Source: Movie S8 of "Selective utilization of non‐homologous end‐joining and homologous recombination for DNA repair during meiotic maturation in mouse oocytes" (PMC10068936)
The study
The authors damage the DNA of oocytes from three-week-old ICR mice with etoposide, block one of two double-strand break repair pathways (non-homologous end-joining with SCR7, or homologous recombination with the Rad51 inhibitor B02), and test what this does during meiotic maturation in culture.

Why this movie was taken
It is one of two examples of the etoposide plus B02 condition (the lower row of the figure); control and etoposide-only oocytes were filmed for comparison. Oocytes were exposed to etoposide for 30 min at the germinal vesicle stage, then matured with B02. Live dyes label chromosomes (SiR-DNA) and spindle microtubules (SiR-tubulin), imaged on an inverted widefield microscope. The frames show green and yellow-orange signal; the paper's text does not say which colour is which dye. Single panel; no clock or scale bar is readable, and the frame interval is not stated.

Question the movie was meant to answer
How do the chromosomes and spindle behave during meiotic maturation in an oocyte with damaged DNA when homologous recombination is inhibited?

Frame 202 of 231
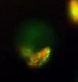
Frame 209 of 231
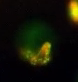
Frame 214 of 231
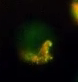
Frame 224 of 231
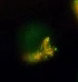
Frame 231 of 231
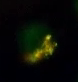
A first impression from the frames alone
A fine, straight SiR-DNA thread persists between the tip and base of the expelled array. A thin line runs along the inward side of the array at 209, 214, 217, 224 and 231, while the tip goes from cap to hook to compact clump and the base changes shape. At 214-231 it appears partly separate from the SiR-tubulin column, so it is not simply the column's edge. A thread that stays taut during rearrangement suggests chromatin under tension between two groups, as entangled or part-repaired homologues might leave. Other possibilities are chromosomes lying on a microtubule bundle, or dye at the boundary between egg and polar body.

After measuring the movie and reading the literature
Thin strand beside scattered chromosomes after egg division
In one filmed mouse egg with damaged DNA and one repair route blocked, a faint thin strand stayed beside the scattered chromosomes to the end of the film, but the images are too coarse to tell stretched DNA from chromosomes lying along leftover spindle fibres.

The tests that would decide what this strand is, a membrane marker, properly separated colours, bridge proteins and recoil after cutting, cannot be run here. The one colour test available came out ambiguous.

When a mouse oocyte finishes its first meiotic division, half its chromosomes should leave in a compact polar body. In this oocyte, damaged with etoposide and matured with Rad51 inhibited, the anaphase spindle bends and the chromosomes end as a strewn array. The first reader saw a fine DNA thread along its inner side and suggested DNA under tension.

The line is real in this oocyte. Frames 209-231 hold about ten independent images among repeats; it is visible in each and begins at 205-207. In frame 214 green rises from 64 to 89 and falls to 73 before the bright column. Support is good to frame 217 and weaker later. The printed 12 h and 14 h panels show it too. It is not exceptional: many array pixels give stronger ridges.

Its content is uncertain. Colour is stored at half resolution. The line's red/green excess, mostly 0.9-1.2, leans towards green, the figure's SiR-DNA. But the spread with seed position is wide, a bare spindle edge produces large false excess, and simulated green and red lines on such an edge overlap. DNA content is favoured, not shown.

Tension is untested. The line is 1-2 pixels wide and about 7-11 long, with hand-set ends. It starts as the inner border of a spindle fan and separates as the column narrows. Its lower end lies in a mid-array clump, not traced to the egg's chromosome set. Chromosome arms or fragments along the leftover spindle edge fit best (about 50%); a stretched chromatin thread (about 20%), a microtubule bundle or a cell boundary remain possible.

None of three other movies shows a matching persistent line: the second B02 oocyte has only brief streaks, making 1 of 2 in this condition. Control and etoposide-only oocytes have other linear features as strong. Treatment dependence cannot be tested.

The paper reports lagging and fragmented chromosomes and displays the strand without comment. The nearest later paper opened describes fragments, with no thread in the passages read. DNA threads and bridges are a known class elsewhere. What is left as new is the description of one strand in one oocyte.

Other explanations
1. Chromatin thread stretched between two chromosome groups (first reader), about 20%. For: green-leaning colour, about 10 acquisitions, lagging and fragmented chromosomes common in this condition. Against: absent in the other etoposide+B02 oocyte; the lower end lies in a mid-array clump and is not traced to the egg set; tension unmeasured; Rad51 block after crossovers have formed is not expected to entangle homologues in particular (established knowledge, untested). 2. Microtubule bundle with bleed-through, about 15%. For: origin as the spindle edge; colour test overlaps it. Against: green peaks while red does not. 3. Egg/polar-body boundary or dye rim, about 10%. For: it borders the hazy green egg. Against: no similar rim elsewhere at gain 4, and the line ends on clumps. No membrane marker. 4. Compression or sharpening edge, about 5%. Against: it recurs across acquisitions and in the separately rendered figure.

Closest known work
Nearest opened: PMC10068936 (source), which displays this strand in Fig. 5A and reports lagging and fragmented chromosomes. PMC11754672 (opened, passages): etoposide and B02 in mouse oocytes, fragments of 1 square micrometre or less outside the spindle; no thread in the passages returned. Left as new: only the description of one persistent strand in one oocyte. Abstract openings only, not opened: PMC6226235, homologous-recombination ultrafine bridges in dividing cells (PICH, BLM; mitosis, protein-marked); PMC4207608, heterochromatic threads between homologues in fly oocytes and failed separation without topoisomerase II; PMC2562520, anaphase I bridges in condensin II mutant fly males, between separating sets, which is not shown here; PMC5665484, DNA damage arrest in mouse oocytes, context only.

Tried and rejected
Direct red/green ratio on the line: unsafe with half-resolution colour. Baseline-subtracted excess with simulated lines in open cytoplasm looked decisive, but the stricter control on a bare spindle edge showed large edge bias and overlapping ranges, so I downgraded it. Blind line search: thread not in the top four and controls also rich in ridges (the output was cut off, losing most of S7; a check covers S7 late frames). Fitting the line with free angle slid to neighbouring features or the search limit, so no length, angle or tautness claim. Ten literature searches of titles and abstracts returned no report of such a thread in mouse oocytes; this is weak evidence of absence.

